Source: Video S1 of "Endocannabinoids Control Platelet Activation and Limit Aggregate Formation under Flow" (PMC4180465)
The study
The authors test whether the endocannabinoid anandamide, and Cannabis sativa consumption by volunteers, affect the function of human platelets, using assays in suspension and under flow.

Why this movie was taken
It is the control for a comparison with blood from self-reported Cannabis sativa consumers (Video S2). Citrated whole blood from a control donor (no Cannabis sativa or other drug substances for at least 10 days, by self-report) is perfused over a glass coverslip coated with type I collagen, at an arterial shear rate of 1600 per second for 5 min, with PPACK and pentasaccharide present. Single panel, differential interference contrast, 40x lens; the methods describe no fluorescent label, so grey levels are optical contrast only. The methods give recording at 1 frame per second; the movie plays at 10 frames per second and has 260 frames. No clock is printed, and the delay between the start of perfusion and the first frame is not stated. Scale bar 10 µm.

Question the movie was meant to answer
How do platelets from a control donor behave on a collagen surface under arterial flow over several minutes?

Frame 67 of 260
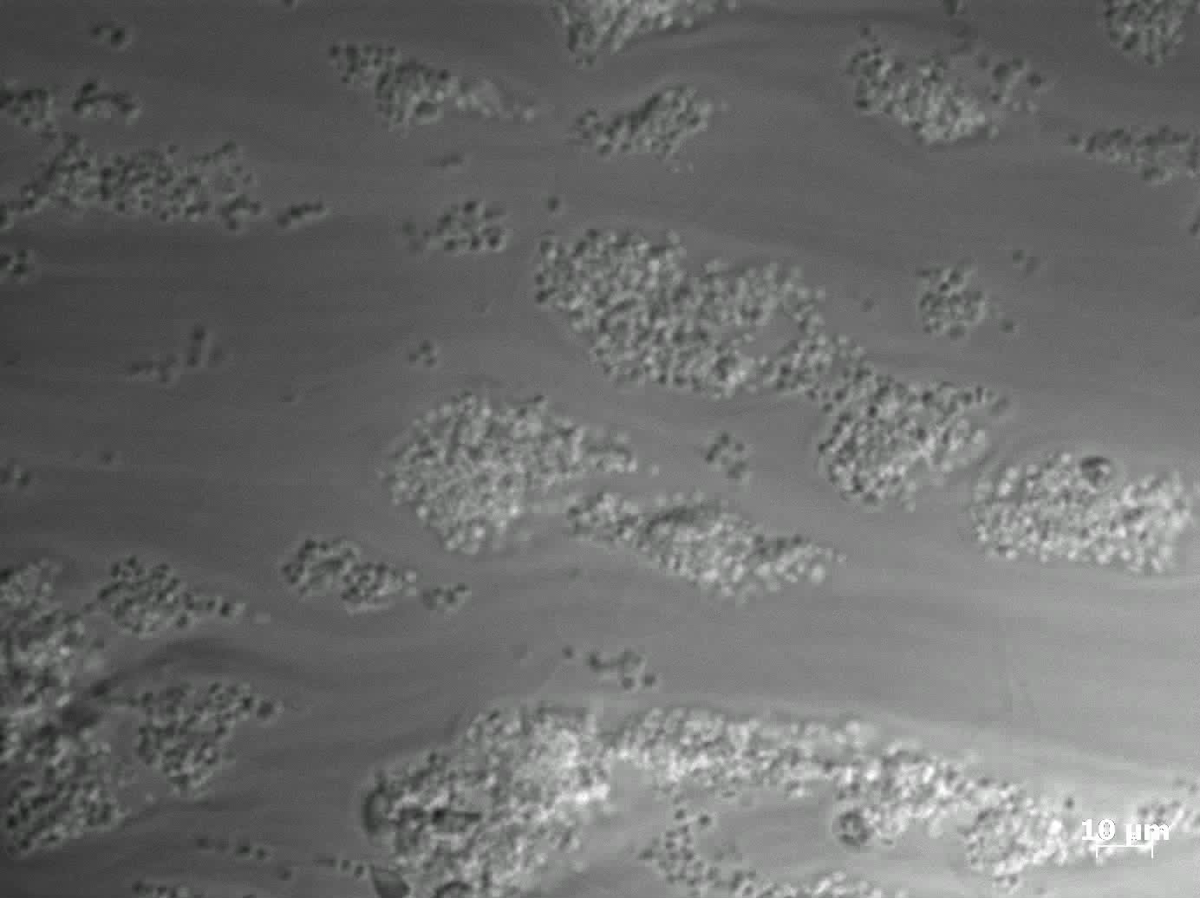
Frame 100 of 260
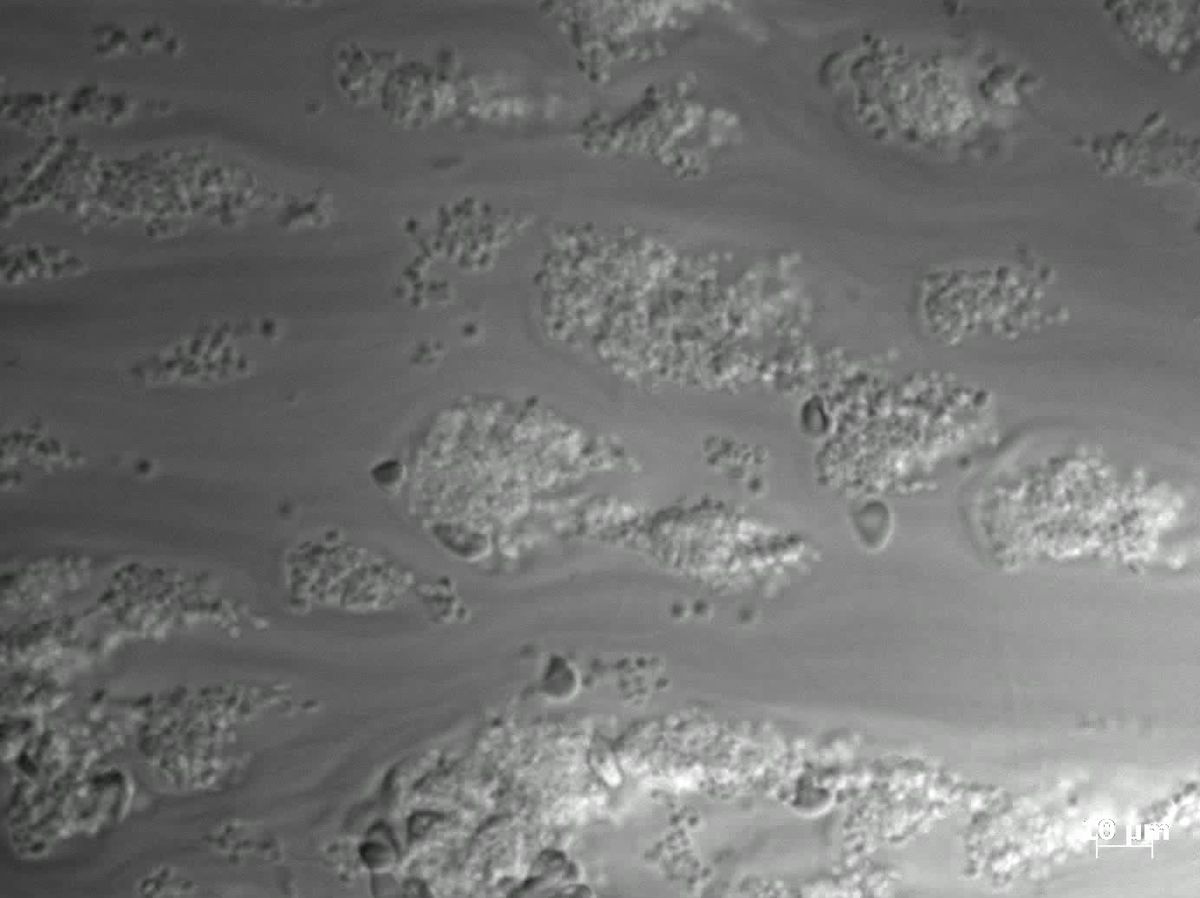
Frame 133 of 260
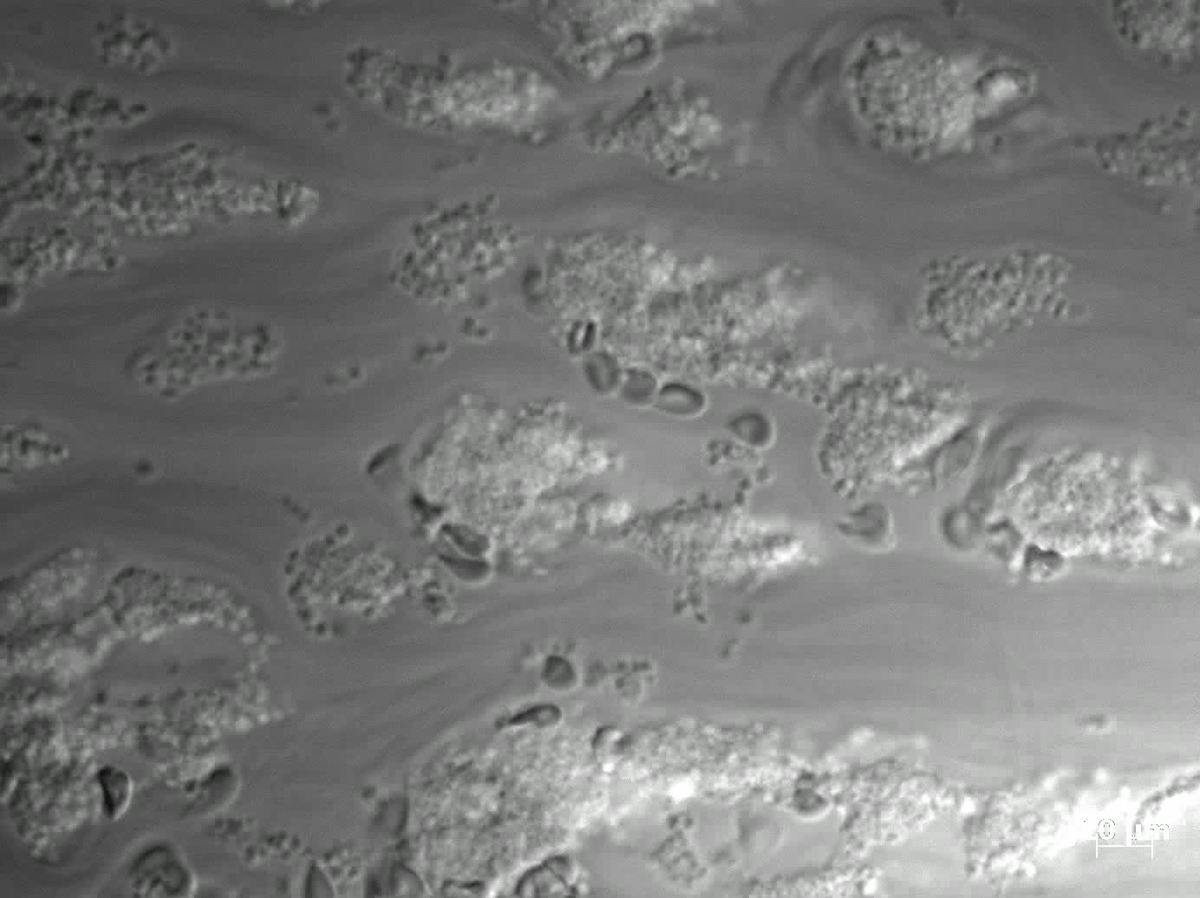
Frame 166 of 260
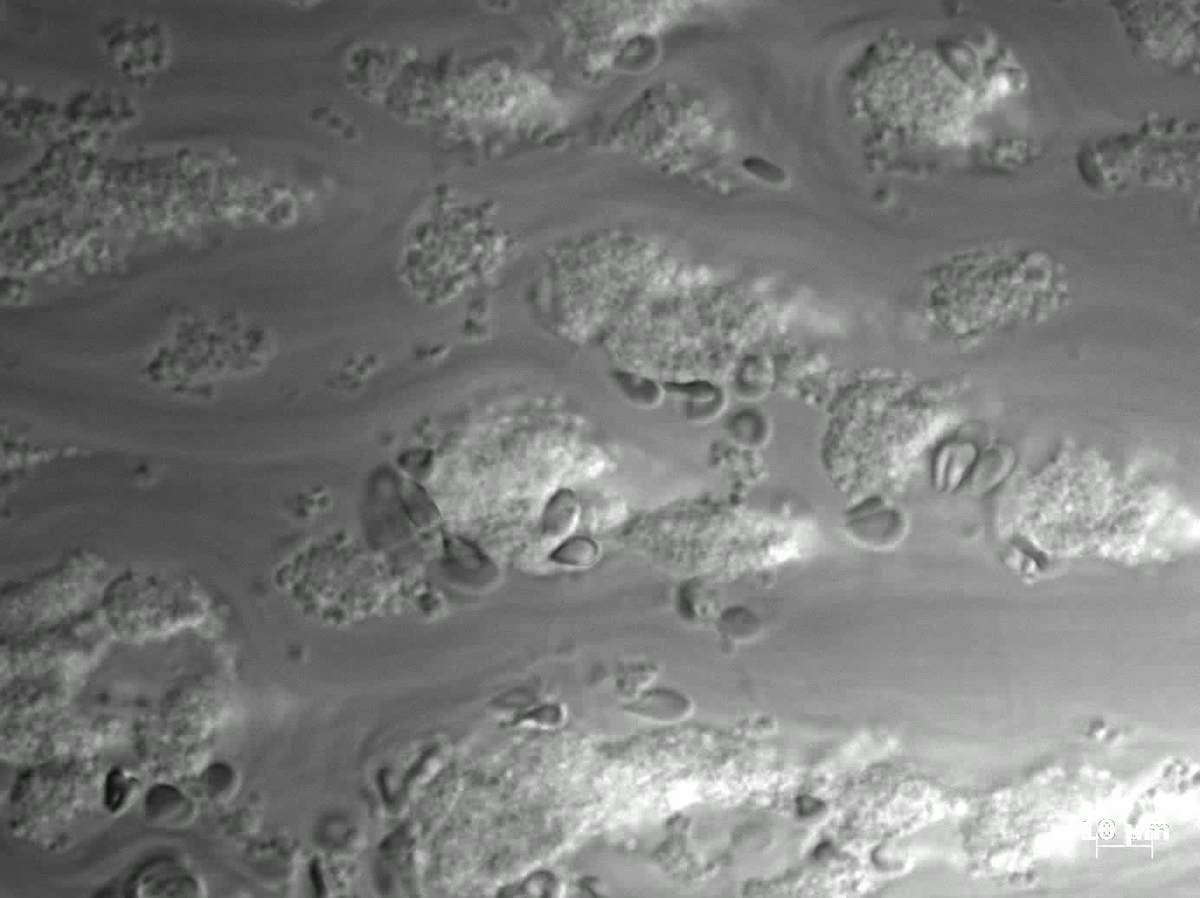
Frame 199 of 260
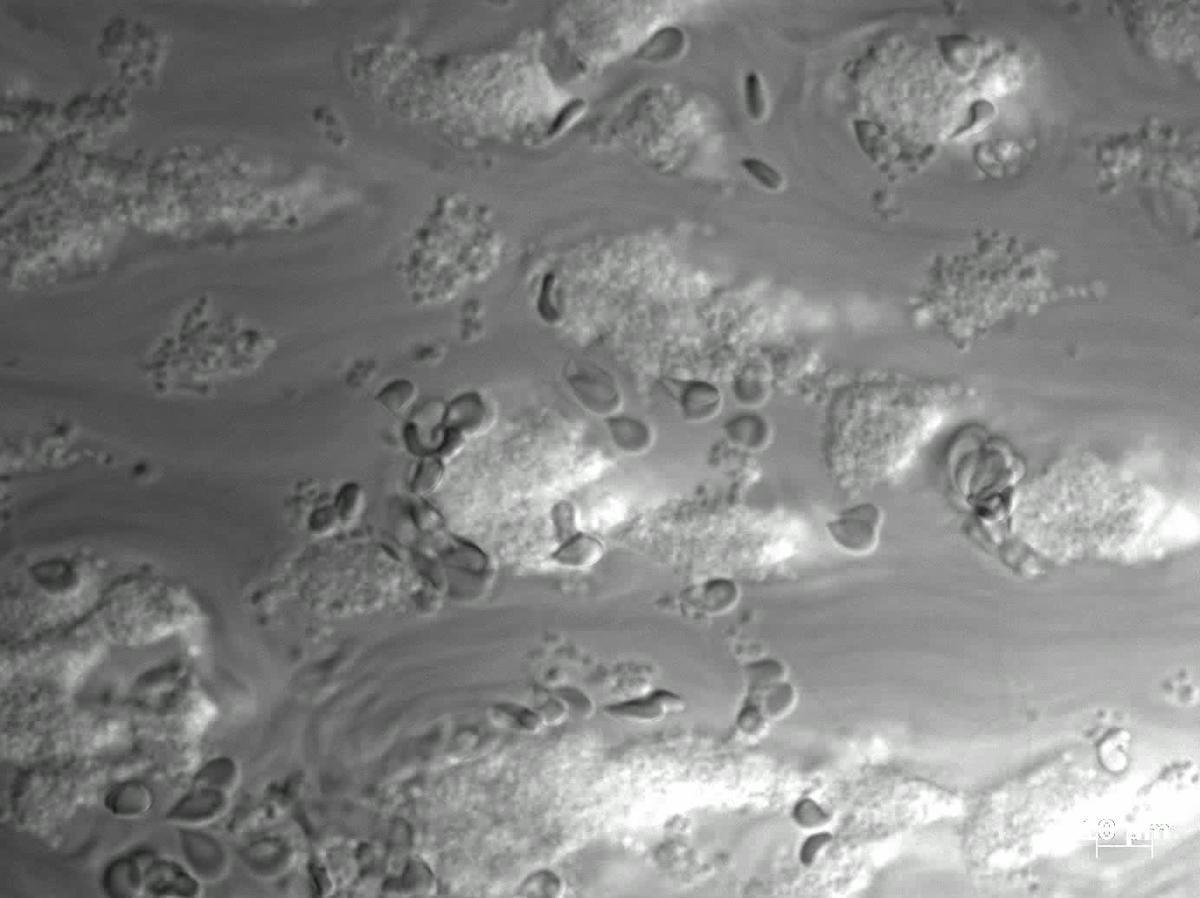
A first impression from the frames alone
Upstream platelet edges of several large thrombi recede downstream after the growth phase. Seen: the central-left thrombus's upstream platelet edge lies clearly farther downstream by about frame 163 and at 255 than at frame 45, by eye on the order of 10 µm. The far-right mass and the upstream end of the lower thrombus shift the same way by a smaller or similar amount. Fixed landmarks, such as the teardrop cell's site from frames 82 to 255, barely move, so stage drift is an unlikely cause. The notes mention only a slight draw-in of one edge near frame 100. Inference: platelet contraction through αIIbβ3 with thrombin blocked, drag slowly pushing the mass downstream, or piecemeal loss of front-edge platelets. Different thrombi moving alike favours a general process. Red cells covering the edge and the rising optical relief of tall masses could mimic part of it.

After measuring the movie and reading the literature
Control-donor platelet clumps shrink inward while blood flows
In one control donor's blood all 14 platelet clumps measured on collagen shrank to between about a third and three quarters of their footprint within two minutes under flow, with thrombin blocked, while in the one cannabis-consumer movie only about a quarter of clumps shrank by more than a fifth.

What cannot be tested comes first: there is one control donor and one consumer donor, no inhibitor and no height measurement, so neither the motor nor any effect of cannabis can be settled here.

The first reader saw the upstream fronts of three large thrombi slip downstream. That is correct in 3 of 3: the upstream texture moves 5.5-6.0 µm between frames 43 and 163. A fixed line on the surface moves about half a micron the other way over the same time, so stage drift is not the reason.

The fronts are only one side of a larger event. Kymographs show platelet features bending inward from upstream, downstream and both flanks. Followed by optical flow, 14 of 14 thrombi lost more than a fifth of their footprint by frame 163, with a median of one half; after drift correction both ends moved inward in 11 of 14. The shrinkage is under way by frame 63 in 13 of 14, while thrombi still grow and before red cells collect, and it slows later. It is therefore not a post-growth phase.

Drag would carry both ends downstream, which is not the pattern. A smaller drag component remains possible: the corrected upstream ends move further than the downstream ends, and 2 of 14 thrombi shift more than 2 µm downstream. Loss of front platelets would leave static texture, whereas the texture moves. Refocusing gives at most about 6% apparent strain. When masks are split into 29 pieces, 28 still contract, but only 15 have both ends inward.

In the consumer movie 4 of 15-16 thrombi passed the same mark by frame 163. It is weaker and patchy rather than absent: 17 of 39 split pieces contract. The paper calls these aggregates unstable and shows endpoints only; I found no mention of contraction, and Figure S1 and Fig. 3 do not show this experiment.

Contraction of thrombin-blocked aggregates on collagen is known after flow stops at 100/s, and aggregates at 1000/s are scored as contracted, losing that tightness when Syk, ADP or thromboxane signalling is blocked. Myosin IIA is the established motor. The movie adds continuous strain during growth at 1600/s: a new case of a known kind. The consumer contrast may simply reflect weaker platelet activation. Measuring strain in the remaining recordings (n=4 consumers), with blebbistatin as reference, would be the next step.

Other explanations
1. Drag: predicts both ends moving downstream. Drift-corrected, the downstream end moves upstream in 12/14 and median field shift is -0.55 µm. Not excluded as a lesser part: 2 of 14 thrombi have net downstream shift above 2 µm, 2 net upstream at frame 163, and the corrected upstream motion (+4.1 µm) exceeds the downstream motion (-2.6 µm). Main cause: 0.03.
2. Piecemeal loss of front platelets: predicts static texture with an eroding edge; kymograph lines bend inward. Some loss cannot be excluded. 0.03.
3. Red cells or optical relief hiding the front: 13/14 already contract by frame 63, before red-cell cover. Affects late front values only. 0.02.
4. Stage drift or refocus: line moves at most 1.2 µm the wrong way; refocus at most about 6% strain. Below 0.01.
5. Tracker bias from arriving platelets: imposed strain is recovered in both movies, but that test does not add new platelets; converging kymograph lines are the independent check. 0.02.

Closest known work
PMC9192180 (passages opened) is nearest: PPACK-treated human blood on collagen; aggregates contract in length and area; ADP/thromboxane inhibitors reduce it. Differs: 100/s, two time points, scored after flow stops.
PMC8745592 (passages opened): aggregates on Horm collagen at 1000/s with PPACK are 'tightly contracted' after 7 min; a visual contraction score falls within 3 min of Syk inhibition, ending in a platelet monolayer; ADP/thromboxane inhibitors act alike. It comes close to the S1/S2 contrast, but scores tightness by eye after thrombi have formed and does not track inward motion in the passages read.
PMC10877441 (passages opened): myosin IIA drives clot contraction and supports GPVI responses.
Left as new: continuous measurement of inward strain during growth at 1600/s, and its weakness in one consumer movie.
From memory, not found in searches 20-22, hence not tested: Ono 2008, Muthard & Diamond 2012, Tunströmer 2018; they may already cover tracking of contraction under flow.

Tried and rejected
Whole-frame phase correlation for drift: dominated by contracting texture. 2D template registration of the background line: lost correlation; replaced by a 1D line profile. Full-resolution parallel flow ran out of memory; half resolution used. First S2 run from frame 15 failed on masking; rerun with the scale bar removed. My earlier wording that S2 clumps 'barely shrink' was too strong once masks were split. Boxed downstream values for central-left and lower lobe include neighbours and are unreliable.

